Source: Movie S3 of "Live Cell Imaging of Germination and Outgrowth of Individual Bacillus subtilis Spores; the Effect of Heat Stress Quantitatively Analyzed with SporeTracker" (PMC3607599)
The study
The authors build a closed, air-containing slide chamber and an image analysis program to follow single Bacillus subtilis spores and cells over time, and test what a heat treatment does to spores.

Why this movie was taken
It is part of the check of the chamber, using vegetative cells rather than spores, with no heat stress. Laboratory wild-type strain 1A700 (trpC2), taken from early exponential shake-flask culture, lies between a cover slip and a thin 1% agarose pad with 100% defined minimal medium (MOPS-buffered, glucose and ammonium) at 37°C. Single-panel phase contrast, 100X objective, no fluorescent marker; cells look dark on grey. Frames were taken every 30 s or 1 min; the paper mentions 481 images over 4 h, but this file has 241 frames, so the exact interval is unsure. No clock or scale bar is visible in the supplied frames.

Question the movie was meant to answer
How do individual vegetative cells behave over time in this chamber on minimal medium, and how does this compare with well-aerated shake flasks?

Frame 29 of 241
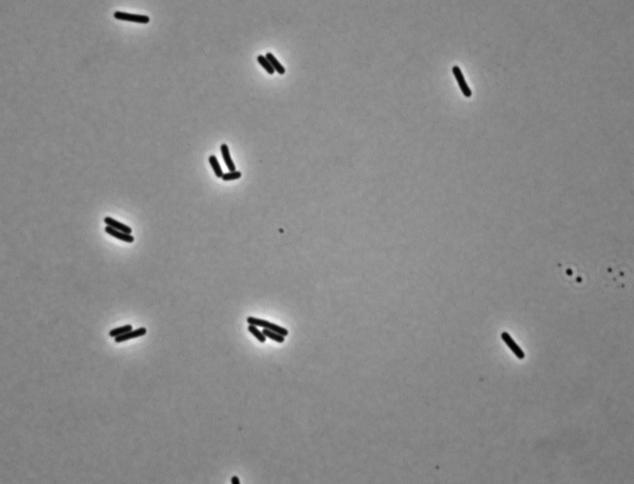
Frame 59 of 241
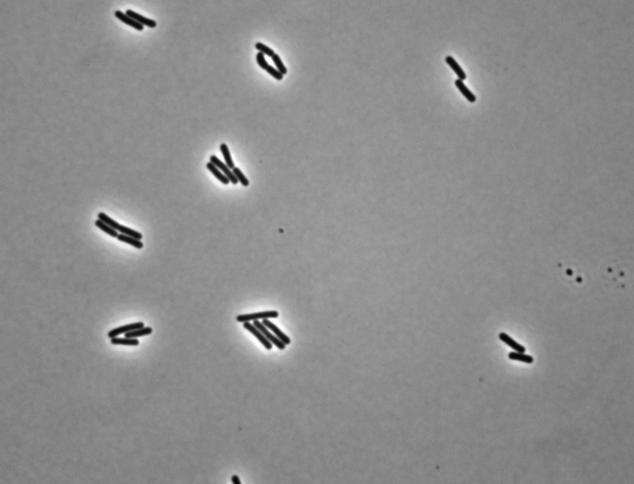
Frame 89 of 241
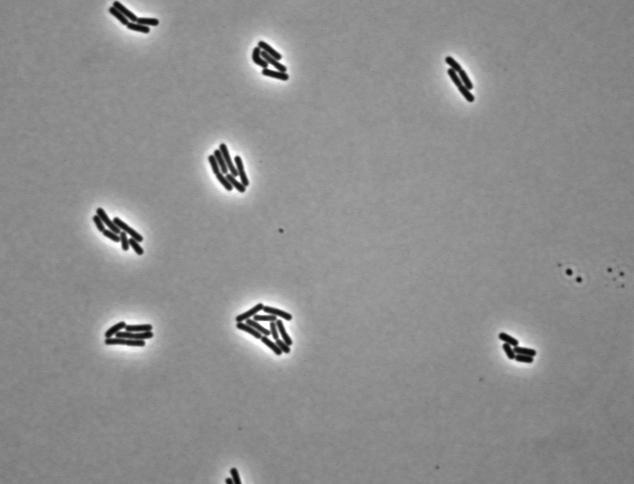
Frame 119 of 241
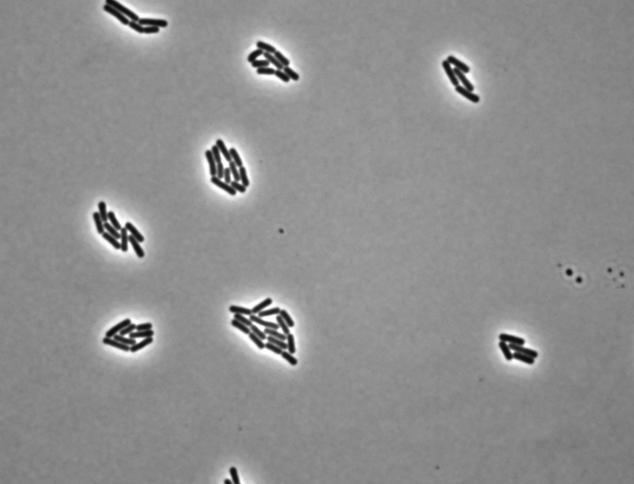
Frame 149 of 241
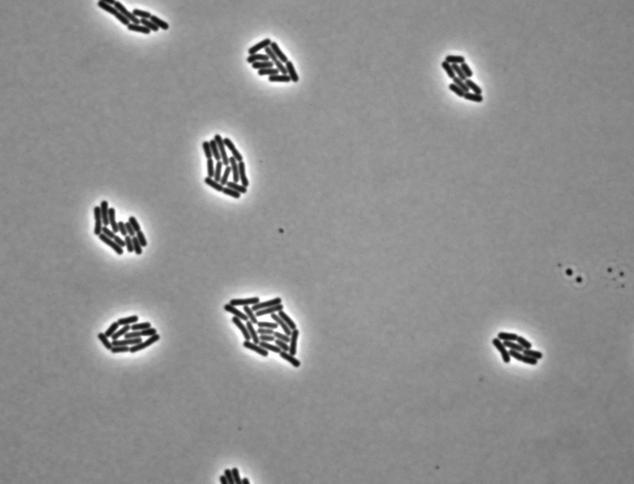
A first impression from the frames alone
Growth per frame falls to about half in every colony, with no crowding threshold. Seen: cell material doubles in about 35-40 frames early and about 70-80 through the middle, in 4-cell and 20-cell colonies alike. The exposed, isolated right-hand groups slow as well, so crowding or local nutrient depletion is unlikely. Inference: the cause is shared, such as a shift from shaken culture, oxygen, light dose, or supply of tryptophan (the strain is trpC2). The factor is close to two, and the background says frames were taken every 30 s or 1 min, so a change of interval would imitate it and must be excluded first. A gradual change argues against that, but the frames carry no clock.

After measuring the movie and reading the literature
Bacterial microcolonies all slow at the same time
In the one movie of bacteria moved from a shaken flask to a minimal-medium agarose pad, all seven fully visible microcolonies gained material about twice as fast per frame in the first 40 frames as later, for a reason the movie cannot show.

First, what could not be tested: no timestamps, no replicate field of this condition, and no change of light, oxygen, tryptophan or pad. The cause is therefore open.

Bacillus subtilis cells moved from a shaken flask to a minimal-medium pad do not gain material at one rate per frame. In 7 of 7 fully visible colonies of this one movie, growth starts fast and later falls. By colony footprint, doubling takes 28-39 frames early, 65-92 in frames 120-160 and 59-70 at the end. Two isolated rods show the fast start directly, lengthening with a doubling of about 33 and 37 frames at constant width. Thresholded dark area gives a larger fall, partly because packed cells look thinner. 'About half' is a fair summary.

All seven bend at frames 49-65, with about two to five cells each. This argues against crowding inside a colony. Movie S4, with a richer minimal medium, does not slow; the diluted rich-medium movies S1 and S2 do, plausibly through depletion, which I did not test.

The serious rival is the clock. Against it, a ramp fits better than a step, Figure 3C labels match frames about 31, 61 and 91, evenly across the bend, and dividing cells become shorter later. But the evidence is mixed. The ramp begins as early as frame 4, and two-break fits agree on frames 43-90 in only 4 of 7. The length comparison rests on three pairs, three isolated cells and two later colonies. S2 labels imply a 13.5-minute doubling, against 23.6 in Table 1, and S4 runs at 2 minutes per frame by its figure. I leave about 20% for uneven timing.

If frames are one minute apart, early growth beats the flask's 54.4 minutes, and whole-movie doubling near 70 frames in three colonies (about 74-78 in the others; a check, my arithmetic) lies near Table 1's 68.9. At two minutes per frame the early phase alone would match Table 1. The paper reports one mean, calls the difference unexplained and suggests transfer stress. A burst followed by relaxation, similar to nutrient-shift responses in E. coli, is possible but inferred, at 0.2.

Verdict: the shared slowing is real in these seven colonies; crowding is unlikely; a changed interval is less likely but not excluded; the cause is unknown. It is a caution about quoting one generation time, not a new phenomenon.

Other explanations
1. Changed or uneven frame interval: about 20%. For: factor near two; S2 time base conflicts with Table 1 and S2 rate halves within about 10 frames. Against: gradual ramp, Fig 3C labels, shorter division length. Gradually uneven sampling is not excluded by the fit.
2. Halo, focus or threshold artefact as the whole effect: about 5%. For: brightness dips 141 to 128 early and halo thins packed cells. Against: rod length and footprint keep the effect.
3. Crowding within a colony: about 5%. Against: 7 of 7 bend together at about two to five cells; the largest group is not the slowest at the end (59 against 62-70 frames). Colonies in S4 do not slow, but its medium differs.
4. Named shared causes (oxygen, tryptophan, pad nutrient, light, temperature, carry-over): sub-cases of the best explanation, none tested. S4 speaks weakly against general oxygen or light failure. A continuing decline is disfavoured by footprint recovery, but thresholded area recovers less clearly.
5. Transfer stress slowing cells from the outset: disfavoured, since the first frames are the fastest seen.

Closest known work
PMC3607599 (opened): same movie; slower mean on MOPS pads, transfer stress suggested. Left as new: the mean covers an initial fast and later slow phase per frame in this field.
PMC10163005 (opened at passages): nearest outside paper. E. coli data and model: upshift delays division and enlarges added volume, downshift favours division. Same: cell size moves with changing growth rate. Differs: controlled nutrient change in E. coli; here no known nutrient change. Left as new: only the setting.
Abstract only: PMC7193368 (violet/blue light arrests B. subtilis growth; no such excitation or arrest here); PMC3073907 (oxygen decline under sealed pads); PMC6813450 (B. subtilis size control); PMC9884231 (E. coli downshift).

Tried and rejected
- First boxes were shifted by the view title bar and cut the upper-right colony; a check curves discarded.
- Integrated darkness: follows focus and halo.
- Skeleton and Hessian measures: noisy in packed groups, cells mis-split; no exact counts claimed.
- Smoothed rate curve: broad change, but smoothing itself widens it.
- S2 seed tracks: one merged (8.7 frames) and dropped.
- S4 per-colony windows: several corrupted by neighbours entering (for example -84, 3713, -771, 17), so only the total and clean colonies are used.

